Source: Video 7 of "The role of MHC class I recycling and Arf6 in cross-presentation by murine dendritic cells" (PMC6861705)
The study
The authors ask how MHC class I molecules and the small GTPase Arf6 travel inside mouse dendritic cells, and whether Arf6 matters for cross-presentation, the display of peptides from taken-up antigen on MHC class I. They compare several forms of the antigen ovalbumin (OVA), including soluble OVA and OVA bound by antibodies (immune complexes).

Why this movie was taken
It follows soluble antigen in living cells that carry labelled Arf6. It shows one cell cropped from Video 6. The cells are the mouse dendritic line DC2.4, expressing Arf6-mCherry (taken to be red). They were given soluble DQ-OVA at 200 µg/ml (taken to be green), a self-quenched OVA that becomes fluorescent as it is degraded; yellow is overlap of the two colours. The paper does not state the display colours. Single panel, one optical plane, one image every 30 s, at 37°C. Recording began 20 min after OVA was added; the printed clock runs from 20:00 to 59:30 min:sec. No scale bar is visible.

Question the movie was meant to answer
Where are the OVA and Arf6 signals in the cell over time, and how, if at all, does their relative position change?

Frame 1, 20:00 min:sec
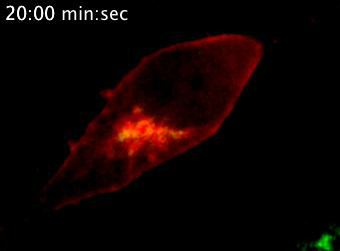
A dendritic cell samples soluble protein by endocytosis, degrades some of it in endosomes and lysosomes, and can cross-present its peptides on MHC class I. Arf6 is a membrane-associated GTPase that, in many cell types, works at the plasma membrane and on endosomes that recycle cargo, including MHC class I, to the surface. DQ-OVA is quenched while intact, so its signal reports OVA already being cut by proteases, not all the OVA taken up. The experiment asks whether that processed antigen lies with Arf6 or separates from it.

Twenty minutes after OVA was added, this elongated DC2.4 cell has already internalised and begun degrading it. Arf6-mCherry lines the plasma membrane and is concentrated in a cluster beside the large dim region that is probably the nucleus, where endosomes commonly gather around the microtubule-organising centre. DQ-OVA signal falls almost entirely within this cluster, as overlapping patches along it, while other parts of the cluster and the cell surface show mainly Arf6. The vesicles are so crowded that overlap could mean shared membranes or just close neighbours. Nearby, DQ-OVA signal without detectable Arf6-mCherry probably belongs to a cell expressing little or no construct, suggesting that OVA processing does not require the tagged protein.

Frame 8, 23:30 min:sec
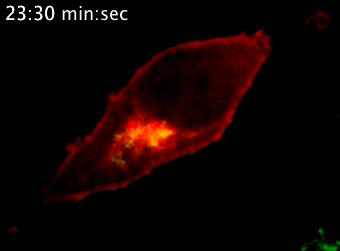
The cell keeps reshuffling its endosomes while most of the processed OVA stays with Arf6 beside the probable nucleus. The Arf6-rich cluster, drawn out along the nuclear edge at 20:00, becomes more compact within the first minute, and DQ-OVA overlap now fills much of its core. Motor-driven gathering of vesicles on microtubules could do this, as could vesicles shifting through the optical plane. The stronger overlap may therefore reflect crowding as well as further OVA cleavage.

A smaller pool of DQ-OVA now lies at the cluster's outer fringe, away from the nucleus, with much less Arf6. Such spots recur there from about 21:00 and may be late endosomes or lysosomes, but there is no marker to identify them, and their origin cannot be traced at 30 s intervals.

At the surface, the smooth end nearest the nucleus becomes ragged with Arf6-bearing folds. In other cells Arf6 promotes actin-driven ruffling, but no uptake is visible here.

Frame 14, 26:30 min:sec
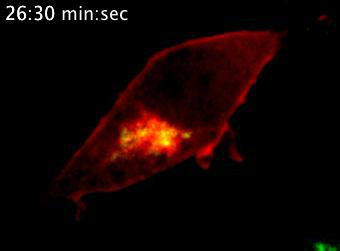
The cell raises its processed OVA beside the nucleus, and that antigen becomes more uneven within the Arf6-rich cluster. Total DQ-OVA signal rises about 1.7-fold from 23:30 to 26:30, while Arf6 in the cell rises by only about a tenth. A parallel recording of this cell at another focal level (Video 6) brightens in DQ-OVA too, so continued OVA cleavage, or delivery of more OVA, is likelier than a focus shift alone. From about 25:00 DQ-OVA brightens most in a patch facing the nearby flank, where degradative vesicles may gather. The thin strand running from the cluster along the nuclear edge gives way by 25:30 to a compact DQ-OVA spot with little Arf6, still at the cluster's margin at 26:30. With the persisting outer fringe, Arf6-poor antigen now lies on two sides, probably in late endosomes or lysosomes, although most OVA signal still overlaps Arf6.

The surface activity shifts too. The nuclear end tapers toward a process that lies mostly out of plane, while the flank near the cluster pushes out an Arf6-rich fold at 25:00. By 26:30 it encloses a dark centre, with a slender process beside it. Actin-driven ruffling, perhaps macropinocytic, would fit, but no closure or OVA entry is seen.

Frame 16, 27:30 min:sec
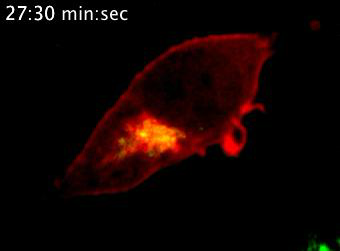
The cell concentrates its surface activity on the flank beside the nucleus, where Arf6-bearing membrane bends into cup-like forms. The fold that enclosed a dark centre at 26:30 has collapsed to a small spur by 27:00, so it probably closed no lasting vesicle. Next to it, a long hooked process appears at 27:00, and by 27:30 a thick-walled ring with a dark lumen stands there. The hook may have curled round to form it, as in macropinocytosis, but one plane cannot show whether it is sealed. Freshly trapped OVA would still be quenched, so a dark lumen does not exclude uptake.

Inside, a small Arf6-poor DQ-OVA spot lies clear of the cluster at 27:00, and only faintly at 27:30. It may be the earlier marginal spot moving away along a microtubule, then leaving focus. The bright DQ-OVA patch also evens out by 27:30. Cleavage should not reverse, so vesicle reshuffling or focus now explains that patch better. Most processed OVA still overlaps Arf6.

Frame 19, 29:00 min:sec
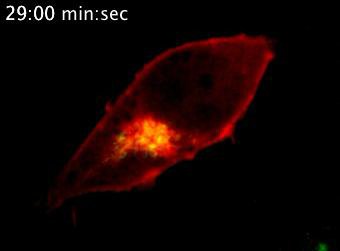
The cell takes down its large surface cup without leaving a visible macropinosome. The Arf6-rich ring of 27:30 is gone by 28:00, replaced by thick, ragged membrane with short spikes. A much smaller loop appears there at 28:30, and by 29:00 the flank is nearly smooth, with one fine process. No comparably large dark vesicle follows inside, either here or in a parallel recording of the cell at another focal level (Video 6), so the ring more likely unfolded or collapsed than sealed. Arf6 stays enriched where the fold was, probably because its membrane merged back into the surface.

The end away from the nucleus seems to lengthen into a taper by 28:30, with isolated Arf6-bearing fragments beyond it at 28:00. The other focal level shows a long tail there throughout, so the tail is shifting in and out of this plane rather than growing.

Processed OVA remains mostly with Arf6 in a cluster that rounds up by 28:30. At the outer fringe, a DQ-OVA spot with less Arf6 than the core sharpens at 28:00 and then gives way to dispersed speckles, while a short strand beside the nucleus fades by 29:00. Endosomes are reshuffling, with no sustained separation from Arf6.

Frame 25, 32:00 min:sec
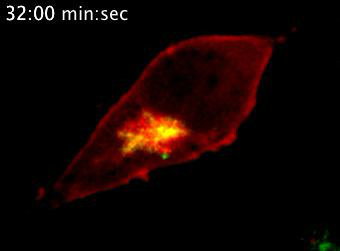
The cell now sets a small part of its processed OVA apart from Arf6, and this time the separation lasts. At 30:00 a DQ-OVA-rich spot appears at the cluster edge facing the nearby flank, still overlapping Arf6. By 31:00 it sits just outside as a compact, Arf6-poor spot, and it is still there at 32:00 after dimming at 31:30. It is probably a late endosome or lysosome that left the crowd or lost its Arf6, although a vesicle drifting into focus could look similar. It stays close by, so no long-range transport is evident.

Most processed OVA remains with Arf6. The rounded cluster spreads into short arms, probably along microtubules, while a bright DQ-OVA core near the nucleus persists from 30:30. Continued cleavage or vesicle gathering could explain this core.

At the surface, an Arf6-rich bulge at 29:30 flattens within 30 s, and a branched protrusion at 30:30 shrinks back by 31:30, with no visible vesicle formed.

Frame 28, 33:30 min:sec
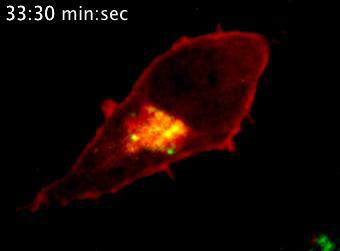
The cell keeps its Arf6-poor compartment of processed OVA docked beside the main cluster. The spot seen since 31:00 is still there at 33:30, overlapping Arf6 more at 33:00 and less again 30 s later. This persistence argues against a vesicle merely passing through focus, and the brief overlap probably reflects Arf6-bearing neighbours pressing close rather than Arf6 exchanging on its membrane.

A second DQ-OVA spot emerges at 32:30 on the cluster side away from the nucleus and brightens by 33:30, but it overlaps Arf6. Continued cleavage, vesicle fusion or a focus shift could explain it. The cluster's short arms draw in meanwhile, so most processed OVA remains packed with Arf6 near the nucleus.

Surface activity now includes the opposite flank, where an Arf6-bearing hook at 32:30 becomes a knob by 33:00, perhaps by folding back; no internal vesicle follows. The thin process now seen beyond the end away from the nucleus is part of a long tail that another focal level shows already in place, so it has come into view rather than newly extended. The tapered nuclear end rounds off by 33:30 in this plane.

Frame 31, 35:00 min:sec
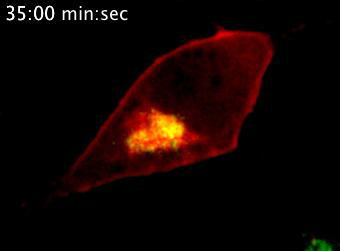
The cell's separate pool of processed OVA becomes hard to tell from the main cluster. The Arf6-poor spot seen since 31:00 is still distinct at 34:00 but gone by 34:30, and by 35:00 only a dim DQ-OVA-rich patch lies at the nearby cluster edge. The vesicle may have rejoined the crowd or left focus, so its separation lasted minutes but was not permanent here. The second DQ-OVA spot has lost its prominence by 34:00.

The cluster settles into two joined lobes rich in both signals, brightest near the nucleus. Beside them, an Arf6-rich area stays poor in DQ-OVA, probably endosomes carrying little degraded antigen.

The surface smooths as the opposite-flank knob flattens. An Arf6-bearing process off the nearby flank, seemingly detached at 34:30, is gone from this plane by 35:00; at another focal level (Video 6) it is joined to the flank at 34:30, so it is a protrusion and not shed membrane. The far tail fades here but stays continuous at that level, so it has left focus rather than retracted. Small dark bodies stay inside the probable nucleus, the largest since the start of the recording; they are probably nucleoli that exclude Arf6-mCherry.

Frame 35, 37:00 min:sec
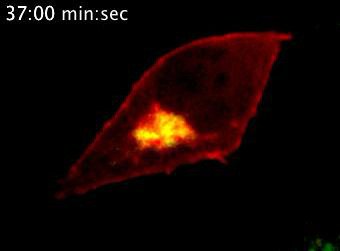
The cell packs its Arf6-bearing and OVA-processing endosomes more tightly beside the nucleus. The two lobes of 35:00 draw together, and by 36:30 bright DQ-OVA overlap fills most of the cluster, leaving Arf6-rich, OVA-poor membrane mainly at its margins. Crowding, further cleavage or a focus shift could each contribute. By 37:00 a thin Arf6 strand with little DQ-OVA reaches from the cluster along the nuclear edge, possibly recycling tubules, although no cargo is marked.

Arf6-poor DQ-OVA spots reappear on the nearby-flank side, one at 35:30 and several at 36:30, but only faint speckles remain at 37:00. The small separate pool therefore recurs without growing.

The nuclear end sharpens from a blunt edge into an Arf6-bearing process. Another focal level (Video 6) shows an extension there already at 35:00, so part of this change is probably the process entering the plane. The nearby flank thickens and puts out short spikes, again without visible uptake.

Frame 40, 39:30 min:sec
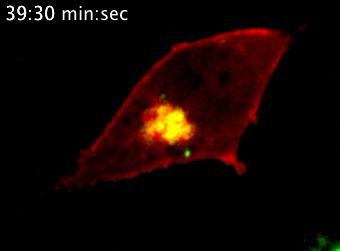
The cell places a compact pool of processed OVA clear of Arf6, farther out than most earlier spots. At 38:30 a bright DQ-OVA spot overlaps Arf6 on the cluster edge facing the nearby flank. By 39:00 an Arf6-poor spot lies between cluster and plasma membrane, and at 39:30 it is brighter but has barely moved. If these are one vesicle, it probably made a quick microtubule run and then paused. A separate late endosome or lysosome entering focus would also fit, and could account for the brightening.

Small Arf6-poor DQ-OVA tags also appear on the cluster's nuclear side from 38:30. Most processed OVA still overlaps Arf6 in the cluster, which is rounder by 39:30, while the Arf6 strand along the nuclear edge fades out.

The nuclear end's Arf6-bearing process, only a fragment at 37:30, shows a stalk with a looped tip at 38:30. Another focal level (Video 6) shows it attached throughout and still extended at 39:30, when little of it remains here, so it slips in and out of plane rather than retracting. The nearby flank loses one spike and pushes out a knob.

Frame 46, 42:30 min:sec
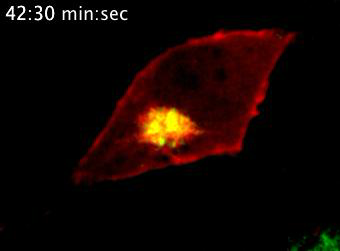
The cell probably brings its outlying compartment of processed OVA back to the main cluster. The Arf6-poor spot that lay between cluster and plasma membrane at 39:30 is gone, and a similar DQ-OVA spot touches the cluster edge at 40:00. By 40:30 that edge is a lobe rich in both signals. Short dynein-driven travel toward the microtubule-organising centre could explain this, although two vesicles crossing the plane could mimic it. The new overlap does not establish fusion or Arf6 recruitment, since crowded neighbours would look the same, and DQ-OVA-rich, Arf6-poor patches reappear along this edge by 42:30.

On the side toward the nuclear end, a short arm carrying both signals emerges at 41:00, thins to faint speckles at 41:30 and is a short point by 42:30. Vesicles or tubules probably move along microtubules there without carrying much antigen away.

The flank's knob draws into a thin filament by 40:30 and is absorbed into a corner by 41:30, as in a retraction fibre. Arf6-bearing fragments beyond the far tail come and go, probably parts of an out-of-plane process.

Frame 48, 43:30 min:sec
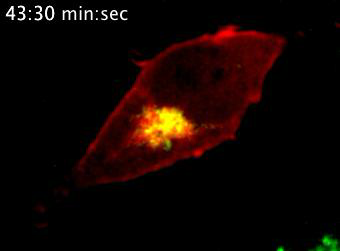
The cell sends a fine row of vesicles or tubule fragments out of its endosome cluster while most processed OVA stays inside with Arf6. The short point facing the nuclear end at 42:30 is blunt by 43:00. At 43:30 a broken line of faint specks carrying both signals runs straight from there toward the flank corner. Its straightness suggests a microtubule track, and it recurs near the arm of 41:00, but direction of travel cannot be read and little antigen is involved.

On the nearby-flank edge, DQ-OVA brightens into an Arf6-overlapping lobe at 43:00 and then dims, as reshuffling or focus would allow. An Arf6-poor spot beside it persists through 43:30, probably a degradative compartment docked at the cluster.

The surface remodels mainly on the opposite flank, where an Arf6-rich fold grows steadily and a spike appears near the nucleus by 43:30. The nearby-flank corner and nuclear tip draw back. Aligned Arf6 fragments beyond the tail are slices of a broad tail process that another focal level (Video 6) shows in continuity, not a retraction fibre.

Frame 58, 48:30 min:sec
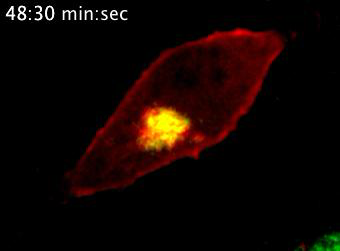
The cell keeps sending small pools of processed OVA to the edges of its endosome cluster and holds one beside the plasma membrane, while most stays with Arf6. The row of specks seen at 43:30 is gone by 44:30, when DQ-OVA spots lie between the cluster and the nearby flank. The one closest to the membrane stays put relative to the nucleus until 46:30, dimming and brightening. Two minutes in one place suggests a late endosome or lysosome docked or trapped in the cortex, and it is not seen fusing. A DQ-OVA-rich point facing the nuclear end at 47:00 shrinks at 47:30 but is back at 48:00, so an antigen-bearing edge recurs there. Total DQ-OVA signal dips by about a fifth around 47:00 and recovers by 48:30, when the cluster is rounder; vesicles leaving and re-entering focus probably explain this better than loss and renewal of cleaved OVA. A small Arf6-rich patch with little DQ-OVA gathers near the flank.

The opposite-flank fold flattens by 44:30, flares again at 46:00 and subsides by 47:00 without a visible vesicle. An Arf6-bearing knob beyond the tail at 45:00 is part of a broad tail continuous at another focal level (Video 6), so its later fading is not retraction.

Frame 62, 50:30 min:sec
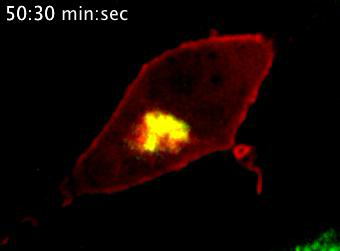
The cell remakes an Arf6-bearing surface loop on the nearby flank while its processed OVA gathers into a stronger core. A bent process grows from the flank corner by 49:30, broadens into a paddle at 50:00, and is a small ring with a dark lumen and a long, thin tail at 50:30. This probably reflects actin-driven folding or curling of a thin sheet, as at 27:30. The ring lies outside the cell body, so no uptake is shown, and its apparent gap from the corner may be an out-of-plane stalk.

Inside, a DQ-OVA patch on the cluster's flank side brightens from 49:00 and by 50:30 joins the core as an arm that overlaps Arf6. Together they arch around Arf6-rich membrane with less DQ-OVA. Vesicle gathering, fusion, cleavage or focus could explain this. A small Arf6-poor DQ-OVA edge remains docked opposite the arm. The Arf6 patch near the flank is gone by 49:30, perhaps drawn into the cluster; nothing shows that it fed the protrusion.

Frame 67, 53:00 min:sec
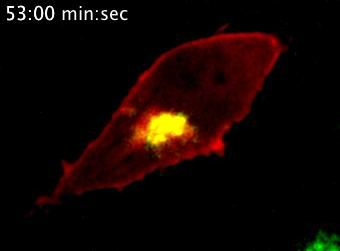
The cell collapses its flank loop and packs its processed OVA into a more compact core with Arf6. At 51:00 the loop is visibly joined to the flank corner, which supports an out-of-plane stalk at 50:30. Only fragments remain at 51:30 and a faint stub at 52:00, with no comparable vesicle inside, so collapse or unfolding is likelier than uptake. By 53:00 a thick Arf6-rich ruffle fills the same corner and the flank bears short spikes, probably renewed actin-driven protrusion.

The DQ-OVA arch, still clear at 51:30, fills in from 52:00 and is compact by 52:30. Vesicles gathering or shifting in focus could do this. Arf6-rich membrane with less DQ-OVA remains on the tailward side, and a small Arf6-poor DQ-OVA edge persists beside the nucleus. Small antigen-bearing vesicles also reach the cell's edge: a spot carrying both signals lies at the membrane beside the nuclear end at 51:30 and is faint by 52:00, and another lies at the opposite flank's membrane at 53:00. Delivery or fusion is not shown.

The tail, split into fine Arf6-bearing strands at 51:00, is a continuous taper by 53:00; another focal level (Video 6) shows it continuous at 51:00, so it returned to focus.

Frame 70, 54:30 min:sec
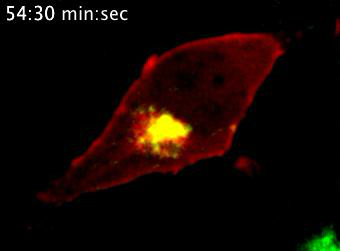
The cell keeps a compact core of processed OVA overlapping Arf6 while shedding, or revealing, small vesicles around it. DQ-OVA patches with mixed Arf6 spread tailward by 54:00, then toward both flanks by 54:30, as expected if endosomes move out along microtubules, though a small focus shift could also expose them. Specks with DQ-OVA already lie near the nearby flank's membrane at 53:30. At 54:30 a fine line of specks runs from near the core toward that flank, ending close to a membrane spot carrying both signals. It resembles the row at 43:30, which supports a recurring track, but antigen was at this edge before the line appeared, so neither direction nor delivery to the surface can be read. The small Arf6-poor edge now sits at the core's tip facing that flank. The opposite-flank patch of 53:00 fades without visible fusion.

The flank ruffle shrinks to a spike by 53:30 and flattens by 54:00. An Arf6-bearing fragment outside the corner at 54:30 is probably an out-of-plane process, as at 50:30. The opposite flank meanwhile raises an Arf6-rich knob, so protrusion shifts sites without visible uptake.

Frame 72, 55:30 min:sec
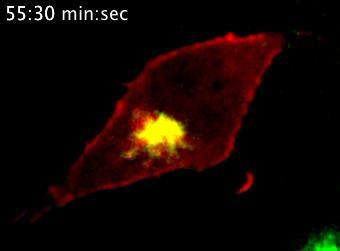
The cell fans short arms of processed OVA out of its endosome cluster while the bright core stays put and overlaps Arf6. The patches facing the nearby flank become richer in DQ-OVA than Arf6 at 55:00. By 55:30 they are several short arms toward that flank, with a mixed-signal patch reaching tailward. Vesicles spreading along microtubules radiating from the organising centre would fit, though a focus shift could add to it. Arf6-rich, OVA-poor membrane remains on the opposite-flank side, perhaps recycling endosomes. The line of specks and its membrane spot have largely gone by 55:00, so that episode was brief and delivery remains unproven. At 55:00 a separate DQ-OVA streak lies against the nearby flank's membrane well toward the tail, far from the cluster, and is gone 30 s later; whether it fused or left focus cannot be told.

The Arf6-bearing fragments beyond the tail at 55:00 resolve into two thin, straight strands by 55:30. Another focal level (Video 6) shows them as parts of one broad tail, so they are its edges or folds cut by this plane rather than retraction fibres. The opposite-flank knob flattens without visible uptake. Outside the nearby corner, the fragment sharpens into a curved sliver, probably a folded sheet cut edge-on, with its attachment still unseen.

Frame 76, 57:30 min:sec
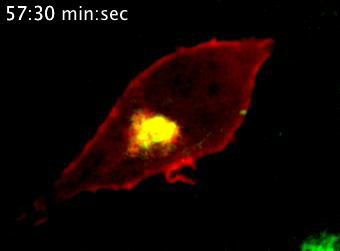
The cell keeps most of its processed OVA with Arf6 in the central cluster, but a small antigen-bearing vesicle again lies at the cell's edge. A DQ-OVA spot with some Arf6 overlap appears at 56:30 beside the nearby flank's membrane, far from the cluster and close to where a spot lay at 54:30. It shifts toward the nuclear end by 57:00 and coincides with the membrane at 57:30. If this is one vesicle, it is moving along the cortex; its route from the cluster was not seen, and it still holds its signal, so fusion or release is not shown. A fine line of specks reappears near that flank at 57:30, again suggesting a track.

The short arms of 55:30 blur into a fringe by 56:00 and largely dim, leaving a compact core, as drawing-in or a focus shift would allow.

The sliver outside the corner shrinks to a dot and vanishes by 56:30. Arf6-rich membrane then thickens mid-flank at 57:00 and raises an open, hooked ruffle by 57:30, probably actin-driven; no closure is visible.

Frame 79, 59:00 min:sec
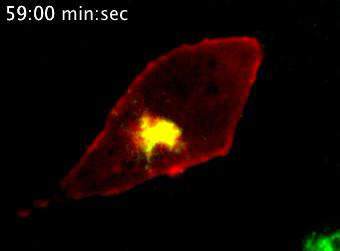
The cell extends a thin arm of processed OVA from its endosome cluster toward the nearby flank, while most stays in the core with Arf6. A short DQ-OVA-rich, Arf6-poor projection at 58:30 becomes a narrow line of specks by 59:00, ending just short of the membrane. Outward vesicle movement along a microtubule would fit, but so would a track coming into focus; no fusion is seen. A second arm, mainly Arf6 at 58:30, overlaps DQ-OVA more by 59:00, through mixing or crowding.

The peripheral spot probably did not fuse at 57:30: a similar spot lies just inside the membrane at 58:00, back toward the flank corner and poorer in Arf6. If it is the same vesicle, it reversed along the cortex. By 58:30 it is gone, perhaps out of plane.

The hooked ruffle branches at 58:00, crumples into a clump by 58:30 and flattens to an Arf6-rich thickening by 59:00, without visible uptake. The nuclear end blunts in this plane, and aligned fragments beyond the tail are again slices of the broad tail that is continuous at another focal level (Video 6).

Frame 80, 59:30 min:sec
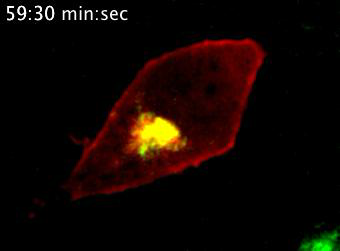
The cell ends the recording with most of its processed OVA still overlapping Arf6 beside the nucleus, and the arm toward the nearby flank does not last. Its line of specks is gone within 30 s, leaving a compact, Arf6-poor DQ-OVA spot at the cluster edge. Vesicles may have drawn back along a microtubule, or the outer track may have left focus; nothing shows delivery to the surface. The second arm dims into a patchy, mixed-signal fringe, with faint specks continuing toward the opposite flank, where a small spot carrying both signals persists at the membrane.

The nearby-flank thickening disperses into small bumps, while a thin, branched Arf6-bearing process appears on the opposite flank near the tail, so protrusion shifts sites again.

Across these 40 minutes, small OVA pools separate repeatedly, but the main pool never leaves the Arf6-rich region. The core's saturated signal could hide finer sorting, and overlap cannot prove shared membranes.

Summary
A dendritic cell takes up soluble OVA and cuts it in endosomes and lysosomes. DQ-OVA reports the cut protein, while Arf6-mCherry marks the plasma membrane and internal membranes, probably endosomes. At 20:00 the cell already holds processed OVA in an elongated, Arf6-rich cluster beside the probable nucleus. DQ-OVA signal in the cell then rises about fivefold by 42:30 and about sixfold by 51:00, after which it levels off, partly because the core saturates. Arf6 in the cluster rises by about half at most, then falls back. The cluster spreads into short arms by 32:00, rounds up by 42:30 and has a dense DQ-OVA core overlapping Arf6 at 53:00 and 59:30.

Small Arf6-poor DQ-OVA pools repeatedly appear around it, notably from 31:00 to 34:00, at 39:00–39:30 and at 59:30; other small spots lie near the plasma membrane (44:30–46:30, 51:30, 54:30, 56:30–58:00). They are probably late endosomes or lysosomes. Fine rows of specks at 43:30, 54:30 and 59:00 suggest microtubule tracks. The surface meanwhile raises and loses Arf6-bearing folds, with cup- or ring-like forms at 26:30, 27:30 and 50:30, but no uptake or vesicle fusion is demonstrated.

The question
Partly answered. Most processed OVA lies in the Arf6-rich region beside the nucleus throughout, while Arf6 also lines the surface. The centre of the OVA pool keeps its distance from a landmark inside the nucleus to within about 10% for 40 minutes, so it neither disperses nor moves to the surface. Overlap strengthens mainly because DQ-OVA rises within existing Arf6-rich membrane (compare 20:00 with 42:30 and 53:00). Minor OVA pools lie apart from Arf6 for up to minutes (32:00, 39:30), and Arf6-rich membrane poor in OVA persists beside the core, so the two distributions are never identical. In a companion cell given immune complexes (Videos 4 and 5), by contrast, the strongest overlap builds up at one cell edge, away from the central Arf6 region. One plane, 30 s sampling, crowding and saturation leave shared membranes and vesicle routes unproven. Intact OVA is invisible, and cross-presentation is not measured.

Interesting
1. DQ-OVA signal rises five- to sixfold while the pool's spread shrinks by only about 15%, so accumulation outweighs condensation. The wider field (Video 6) brightens too, including cells without visible Arf6, so continued cleavage or uptake is likelier than focus. Confidence is high for the rise, low for cleavage versus uptake. Washing out OVA, protease inhibitors and always-fluorescent OVA would separate them.

2. Arf6-poor OVA pools recur mostly toward one flank, and rows of specks repeatedly run there. This could mean polarised sorting along stable microtubules. Confidence is moderate for recurrence, low for sorting, since focus could contribute and some spots reach the opposite flank (53:00, 59:30). Fast 3D tracking with LAMP1, Rab11 and tubulin markers would test identity and direction.

3. A neighbour shows strong DQ-OVA signal with little or no detectable Arf6-mCherry (20:00, 59:30), as do several cells in Video 6. OVA processing probably does not need the tagged protein, and bleed-through does not explain the overlap, because even the brightest DQ-OVA there gives almost no signal in the Arf6 channel. Confidence is high for little bleed-through, moderate for processing, since endogenous Arf6 may remain. Arf6 knockout with rescue would test it.

